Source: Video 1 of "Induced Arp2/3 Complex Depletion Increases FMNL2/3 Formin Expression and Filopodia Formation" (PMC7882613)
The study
The Arp2/3 complex builds branched actin filament networks. The authors use immortalised mouse embryonic fibroblast lines with a floxed Actr3 gene (encoding the Arp3 subunit) and a tamoxifen-inducible Cre recombinase. Tamoxifen, routinely given for 96 h, triggers deletion of Actr3; DMSO/EtOH is the vehicle control. They then examine cell shape, spreading, migration and actin dynamics.

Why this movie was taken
It is part of the spreading experiments, and follows live cells immediately after seeding on fibronectin. Actr3 fl/fl cells of clone Arp3.7 are shown side by side: left, DMSO-EtOH control; right, tamoxifen-treated. Imaging is phase contrast, so there is no fluorescent marker and grey levels do not report any particular protein. The printed clock is in minutes and seconds and runs from 00:00 to 58:00 (175 frames, so about 20 s apart if evenly spaced). Scale bar 20 µm in each panel.

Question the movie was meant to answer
How do cells with and without induced Actr3 deletion spread on fibronectin, and what does the cell edge do in each case?

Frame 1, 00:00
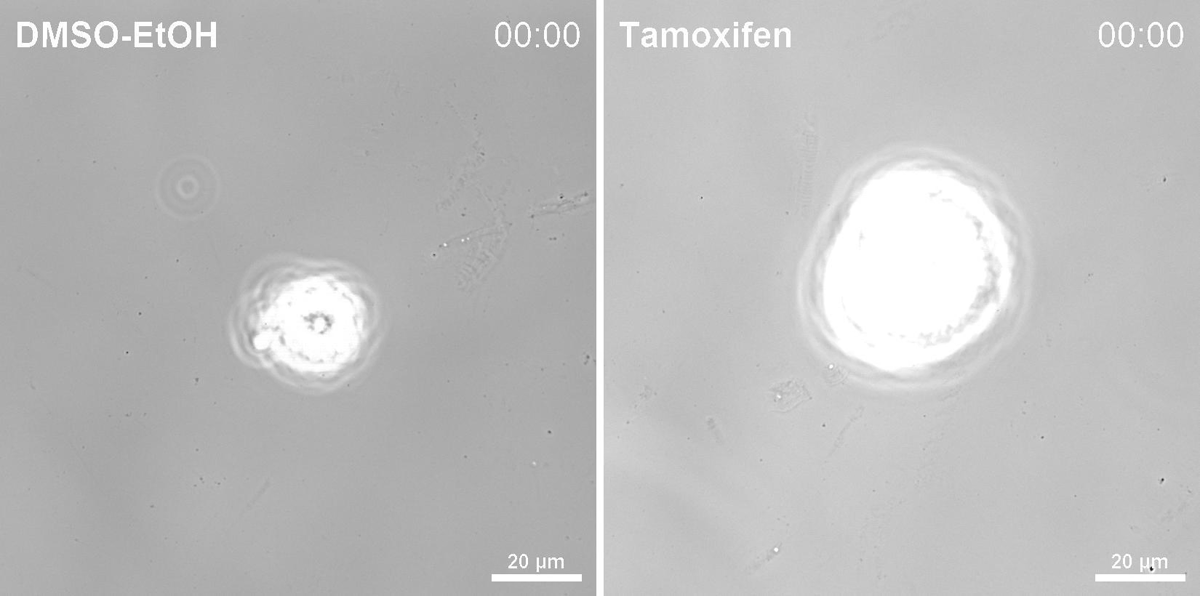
Both fibroblasts are still rounded and have only just settled on fibronectin, so spreading has yet to begin. Each stands tall enough to refract strongly, giving a saturated body with phase fringes and no thin, flat margin around it. A fibroblast normally leaves this state when integrins bind fibronectin and signal through Src/FAK to Rac. Rac activates the WAVE complex, which turns on Arp2/3; Arp2/3 nucleates new filaments as branches on existing ones, and this dense network pushes the membrane out as a lamellipodium. New adhesions anchor the advance, while myosin II and cortical tension resist it.

The experiment asks what remains when Actr3 is deleted and the complex loses its Arp3 subunit. Formins and Ena/VASP could still build unbranched filaments and filopodia, and pressure could still drive blebs.

The control cell is about 25 µm across, with a small knob on one side that may be a bleb. The tamoxifen-treated cell is roughly 40–45 µm across, though glare exaggerates both widths. Such bulk could reflect failed cytokinesis and polyploidy during the days of treatment, but ordinary variation or fused cells would look the same, and one cell cannot decide. Its size will matter when comparing spread areas.

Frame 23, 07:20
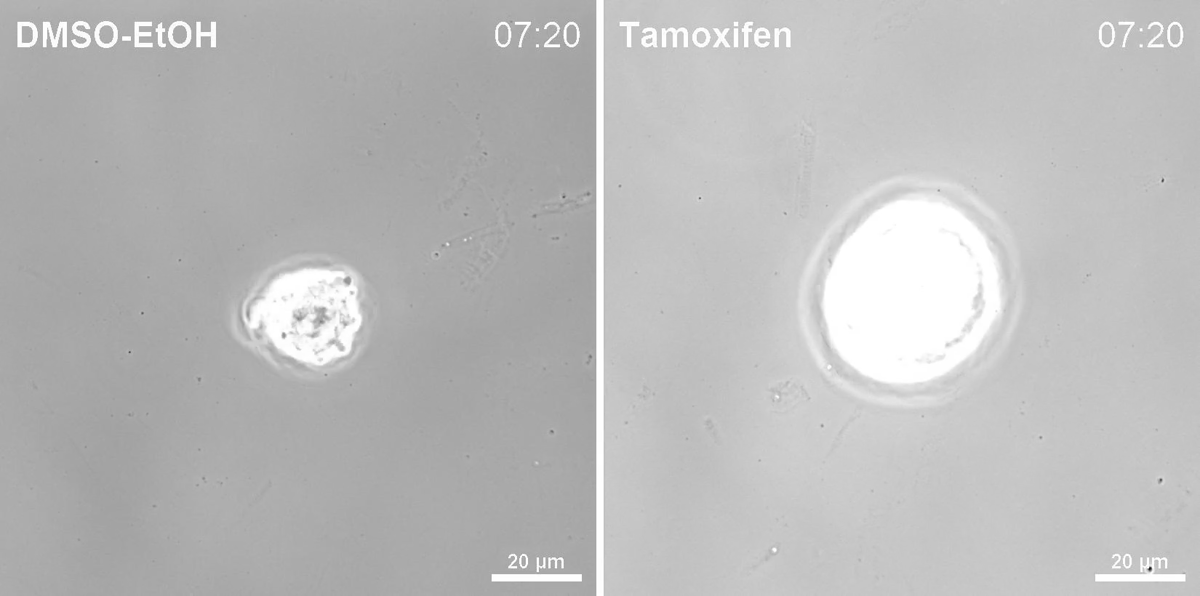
Neither fibroblast has begun to spread by 07:20, but the control cell's surface is already active. On one flank, lobes swell and shrink between frames about a minute apart, most clearly around 02:20 and 05:00, and small rounded bumps appear on the opposite edge from 05:00. This supports the earlier bleb reading: cortical myosin probably drives pressure that lifts membrane off the cortex, and actin then reassembles beneath it and pulls it back. Small ruffles could look similar from above. By 07:20 the body is more angular and shows internal texture, so the cell may be starting to flatten, although a focus change could contribute. It is still about 25 µm wide, with no lasting lamellipodium.

The tamoxifen-treated cell stays tall and becomes rounder and smoother, without visible blebs or protrusions. Its slightly smaller outline probably reflects cortical rounding or settling through focus. Because the control has not spread either, this quiet edge cannot yet be attributed to Arp3 loss.

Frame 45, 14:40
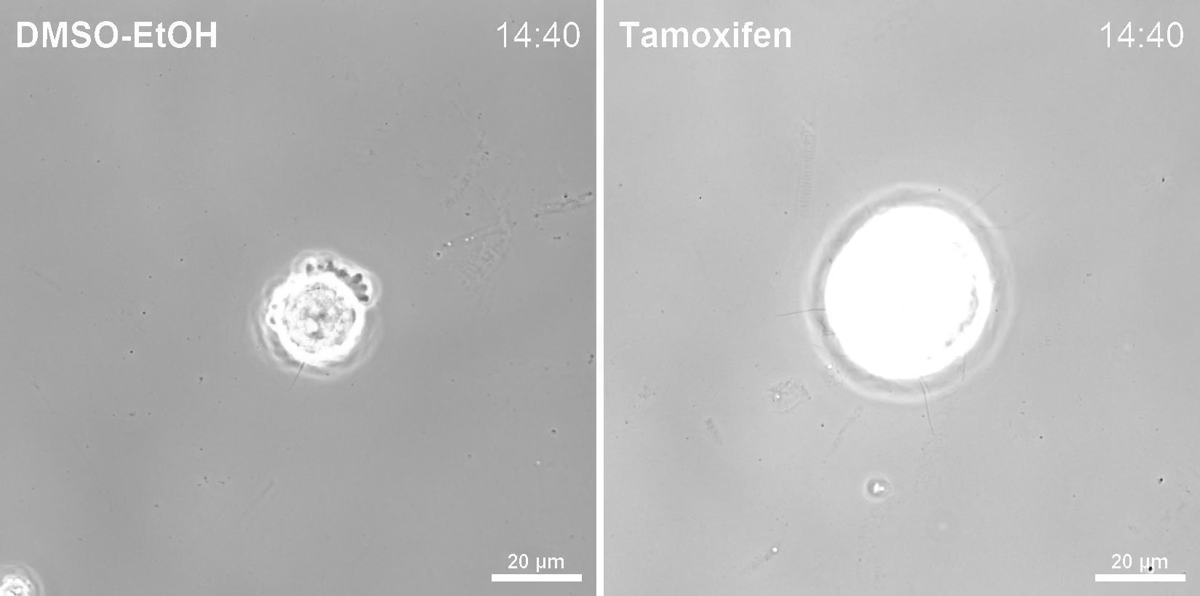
Both fibroblasts now begin to explore the fibronectin, but with different edges. The control cell concentrates its activity on one side. The out-of-focus lobe on the opposite flank is largest around 09:40 and then subsides, while rounded, phase-dark lobes come and go on the active flank: one present at 11:00 is gone by 11:20, several rise at 11:40, and from 13:00 that flank stays protruded, widening by 14:40 into a scalloped margin a few micrometres deep. Rounded outlines replaced within 20 to 40 seconds fit repeated, pressure-driven blebbing at one site. The growing persistence there leaves room for an early ruffling lamellipodium, with Arp2/3 branching downstream of Rac. One short filopodium also projects from the far side from about 13:00.

The tamoxifen-treated cell remains tall and smooth-edged, but from about 11:40 it puts out straight, hair-thin filopodia, which by 14:40 reach roughly 10 µm. They extend into ground the cell never covered, so they are not retraction fibres. Formins and Ena/VASP can build such bundles without Arp2/3. Because the control makes one too, the contrast so far is the missing broad margin, and that could still be a delay.

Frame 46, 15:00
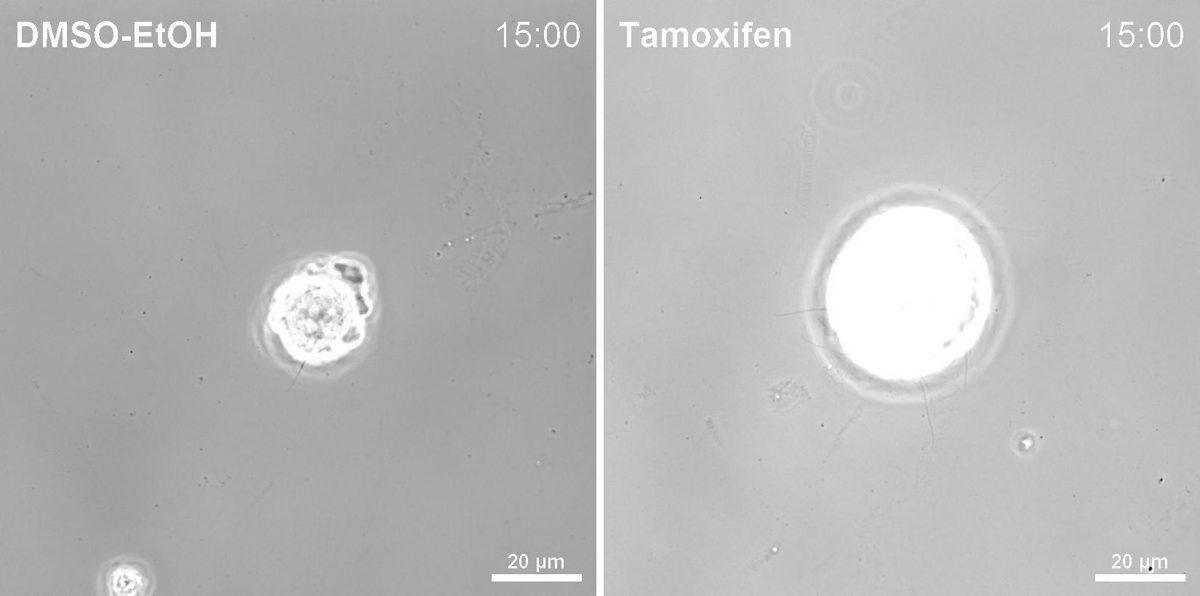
The control fibroblast rebuilds its active margin within 20 seconds. The row of scallops, each about 2 µm wide, gives way to a few broader dark patches, one roughly 6 µm across. Activity also appears further around the same flank, where another patch emerges beside the body, while the small bumps on the opposite edge fade. The margin reaches only slightly further out, so the cell is reorganising its edge more than gaining ground.

Neighbouring blebs may be merging or being replaced as actin reassembles beneath them, or ruffles may be folding and flattening. Such fast turnover again suits blebs at least as well as a lamellipodium; steady advance over fibronectin would tip the balance the other way. The single filopodium stays in place.

The tamoxifen-treated cell remains tall and smooth-edged. Its main filopodia persist, the lower one perhaps a few micrometres longer, with one or two faint new ones. Persistence in place suggests some are attached at their tips, though nothing here shows adhesions.

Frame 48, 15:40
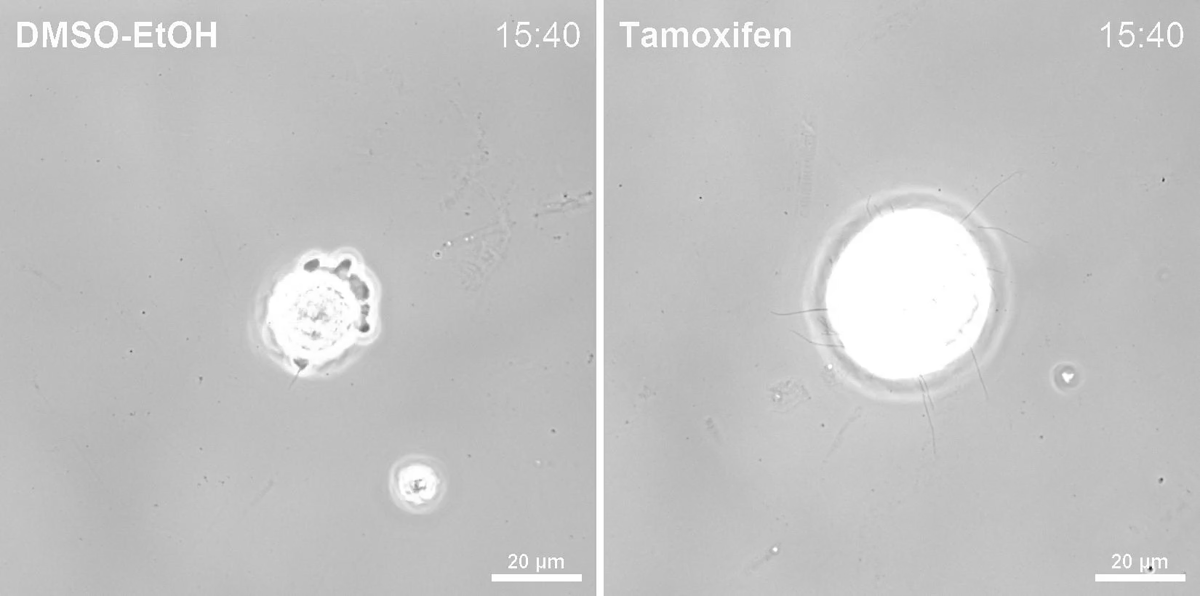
The control fibroblast is now pushing out along more of its perimeter, but as separate lobes rather than a continuous sheet. The broad patches of 15:00 break up, and by 15:40 a chain of smooth, rounded lobes runs along the active flank, reaching slightly further out, most clearly at one end. Rounded contours and turnover within 20–40 seconds favour blebs, inflated by myosin-driven pressure, over a uniform Arp2/3 lamellipodium, although small local ruffles would look similar. A separate dark patch appears at the base of the lone filopodium at 15:20 and widens into a triangle. Membrane may be filling in around that filopodium's root, as can happen when actin networks grow beside an anchored bundle.

The tamoxifen-treated cell still makes only filopodia, now in more directions. Several reach about 15 µm, with the clearest gain on one upper flank, though sharper focus may reveal some that were already there. Its body remains tall, with no flap between them, so filopodial growth has not yet produced spreading.

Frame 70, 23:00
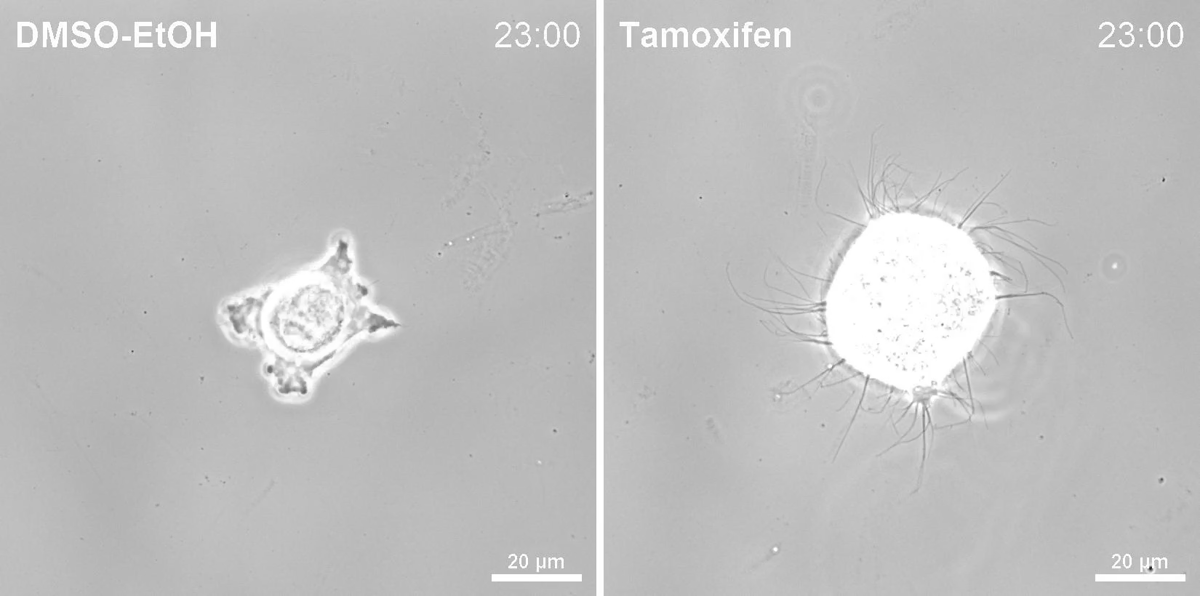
The control fibroblast has begun to spread, converting short-lived lobes into lasting arms. Lobes ring the body by 18:00. The first arm grows from the site of the lone filopodium, and three more, one of them blunt, follow where lobes already stood and filopodia appear between about 19:00 and 19:40. All four arms therefore arise beside a filopodium. By 23:00 the cell spans about 40 µm, and its dimmer, textured body suggests flattening. Such sustained advance weakens my bleb reading: Arp2/3-driven actin growth secured by adhesions now fits better, perhaps guided by the filopodia, while the taut edges between arms probably reflect contractile tension.

The tamoxifen-treated cell multiplies its filopodia instead, to dozens, some 20 µm long or more. Many curve, so they are probably not stretched between firm anchors. From about 19:00 a small flat web persists at one cluster's base and the body draws to a point there, suggesting attachment under tension. Membrane filling between filopodia is one way to advance without a lamellipodium, and this may be a first instance. The cell otherwise remains tall, making simple delay less likely but not excluded.

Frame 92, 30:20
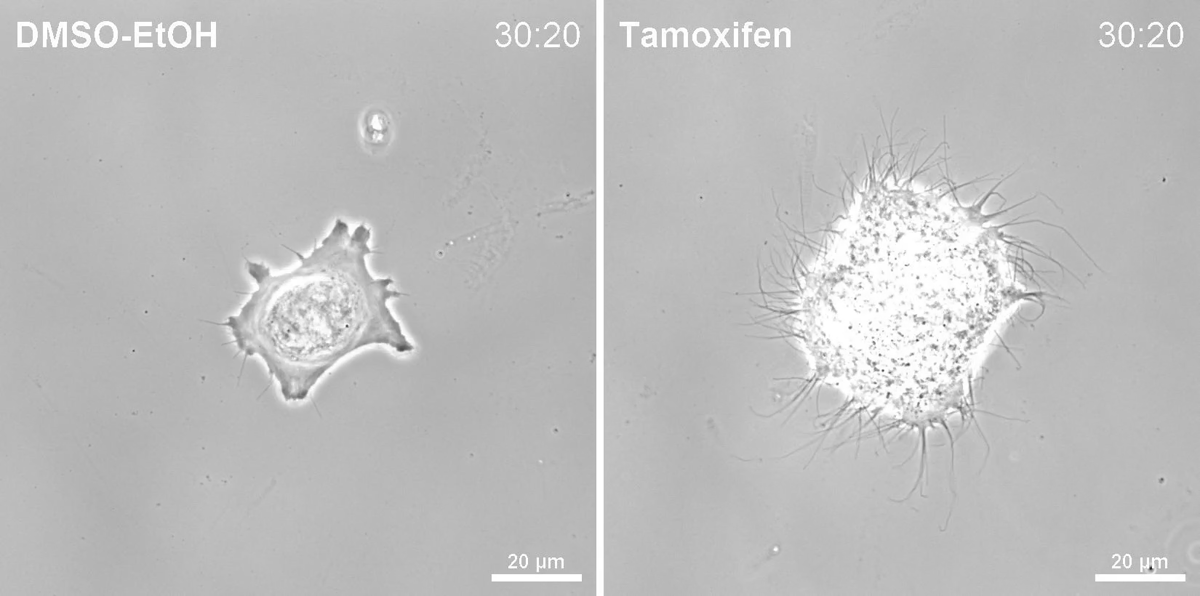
The tamoxifen-treated fibroblast has now started to spread, advancing between its filopodia. Its body widens from about 38 to 50 µm, a margin speed of roughly 0.8 µm/min, and becomes more granular as it flattens. Small webs thicken at filopodial bases, first below and later on the upper flank, while the margin moves outward over their roots. This strengthens the web-filling idea and shows that 23:00 was a late start, not a block. Formin- or Ena/VASP-built bundles probably provide tracks that membrane fills between, perhaps helped by pressure; residual Arp3 cannot be excluded. One straight, then slightly concave edge between two attached points suggests contractile tension.

The control fibroblast gains little span, reaching about 43 µm, but fills in between its arms. Its body halo fades as a thin sheet surrounds the cell centre. Filopodia sprout from most of its arm tips too, and one that appears on a bare flank around 27:40 is engulfed at its root by a new arm within a minute. Filling membrane around a filopodial root is therefore not special to the treated cell; the difference lies in how many filopodia each makes and how broad the arms become. Arp2/3 networks probably widen the control's arms, yet concave edges and dark, changing tips show that protrusion stays local rather than forming one continuous lamellipodium.

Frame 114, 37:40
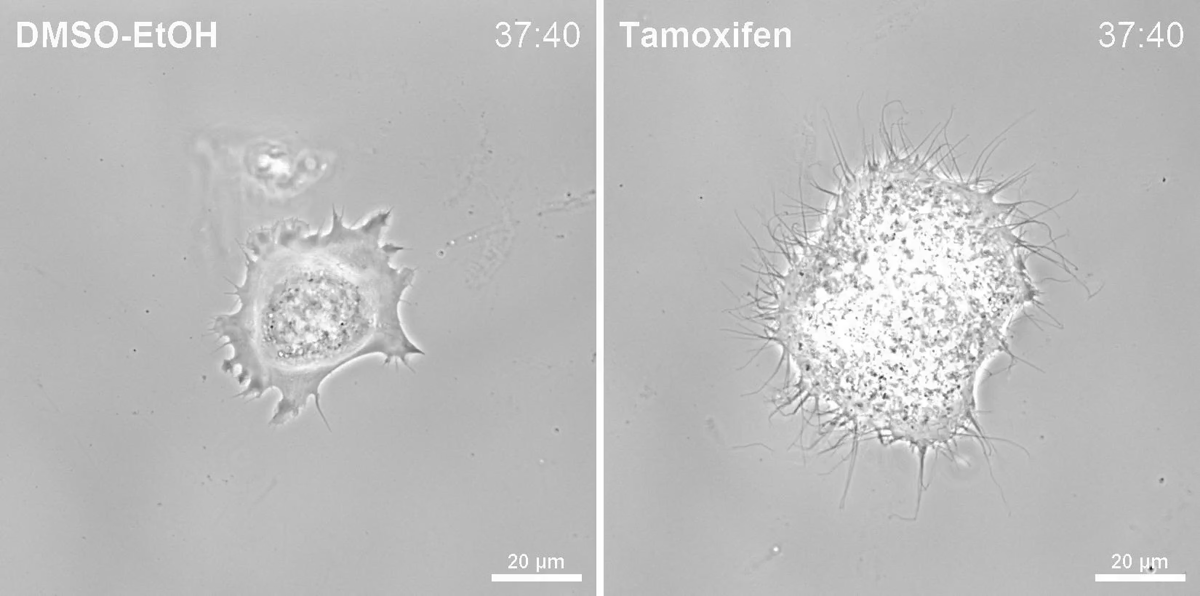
Both fibroblasts are now spreading all the way round, and the tamoxifen-treated cell broadly keeps pace. Its body grows from about 50 to 57 µm across, its margin advancing at roughly 0.4 µm/min, about half the speed of its first burst. A thin, grey lamella replaces the steep flank, and granules appear in it as cytoplasm flows into the flattening rim. The upper-flank webs merge with this margin, which swallows filopodial roots and stays indented between them. This supports membrane filling between bundles, though residual Arp3 remains possible. The one unfilled edge gains only about 1 µm while its ends advance, curving into a concave arc, as expected for a contractile edge held between adhesions.

The control cell enlarges its footprint by about a third and reaches some 54 µm from tip to tip by broadening its sheet. Its arms become short spikes on a wider margin. On one upper flank, separate dark lobes at 36:20 flatten and join by 37:20 into a thin sheet with a fine scalloped fringe, still there at 37:40, probably an Arp2/3-driven ruffling lamellipodium. Another flank stays concave. The difference now looks more like edge architecture than ability to spread, at least in these two cells.

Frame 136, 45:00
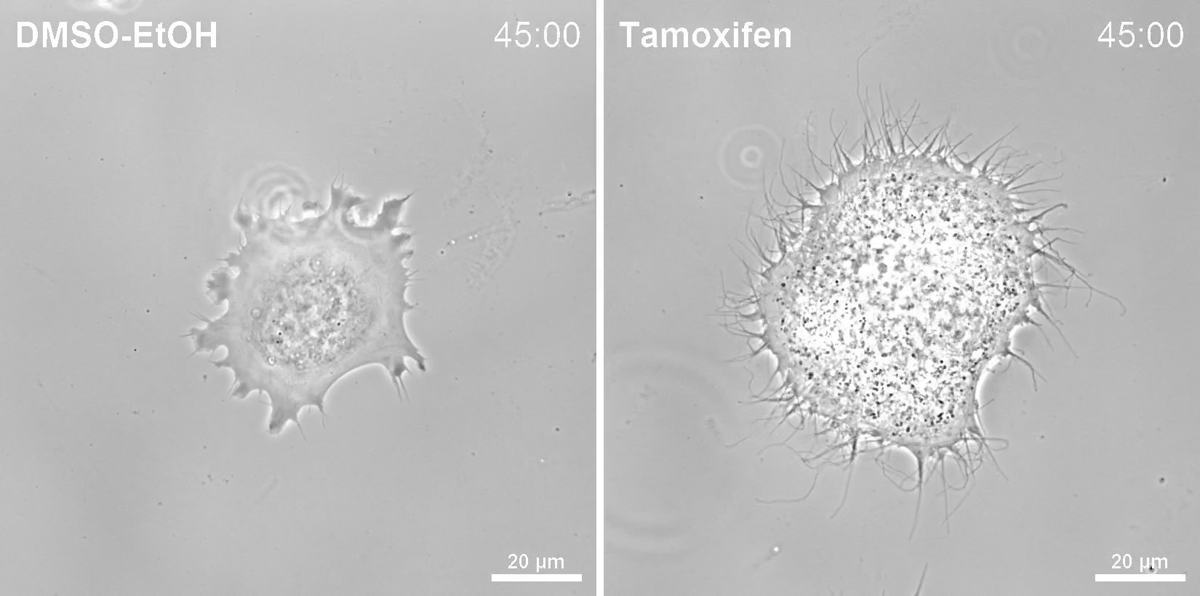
The control fibroblast now thins and widens together, while the tamoxifen-treated cell slows. The control's tip-to-tip span grows from about 54 to 61 µm and its footprint by another third as its body dims and the bright rim around its centre fades, so cytoplasm is flattening into the sheet. Its scalloped fringe had given way to dark-tipped spikes by 39:00, so it was a transient ruffle, not the start of a continuous lamellipodium. Spikes are remodelled over minutes, with small concave bays between them. Local Arp2/3 growth pushing from anchored points, with contractile tension between, would explain this. By 45:00 a rounded dark flap has swelled on one flank and folds appear at one corner; both are probably new ruffling, although floating debris blurs that corner.

The tamoxifen-treated cell widens only about 4 µm, to about 61 µm on average, its margin now moving at roughly 0.3 µm/min, yet more granules become resolvable as its body thins. Short webs between filopodial roots give its upper margin a regular, tooth-like outline, while the free lengths still bend and sweep. The concave arc creeps out by less than 1 µm, suggesting durable attachments at its ends and tension along it. Slowing may reflect rising membrane tension or depleted membrane reserves, neither measured here.

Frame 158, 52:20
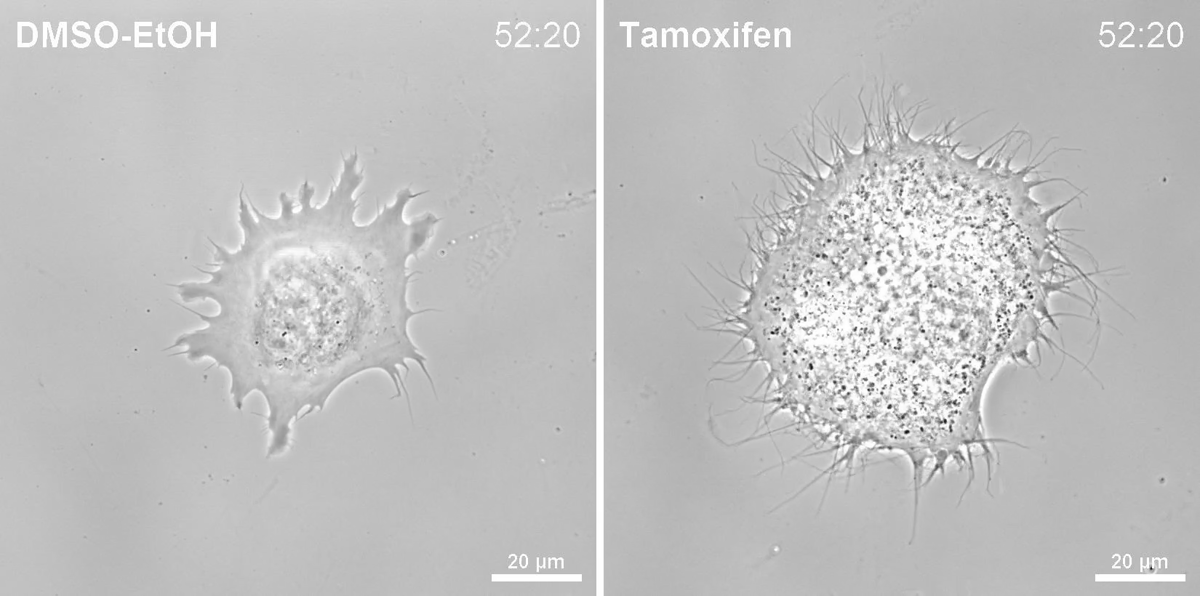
The control fibroblast now gains reach mostly by lengthening separate arms, not by advancing a continuous front. Its tip-to-tip span grows from about 61 to 69 µm while its footprint enlarges by only about a tenth, far less than in the previous interval. One forked arm extends several micrometres beyond the upper flank and others lengthen on opposite sides. The folds seen at 45:00 resolve into these jagged arms, so any ruffling there was again short-lived. Local Arp2/3 branching probably drives the broad tips, while contractile tension may hold back the deep bays between them. A control edge this discontinuous means the two conditions cannot be separated simply as lamellipodium versus none.

The tamoxifen-treated fibroblast keeps spreading at about 0.3 µm/min, adding about 5 µm to reach roughly 66 µm across. Its grey, granule-poor rim widens on one flank, and filopodial bases form tapered webs while the free lengths keep bending. The margin fills beside the upper end of the concave arc, narrowing it, and the middle of the arc itself moves out by about 1.5 µm. The arc is therefore slow rather than fixed: tension between its ends probably delays the advance without stopping it. Web-filling continues elsewhere, whether through bundled actin alone or with help from residual Arp3.

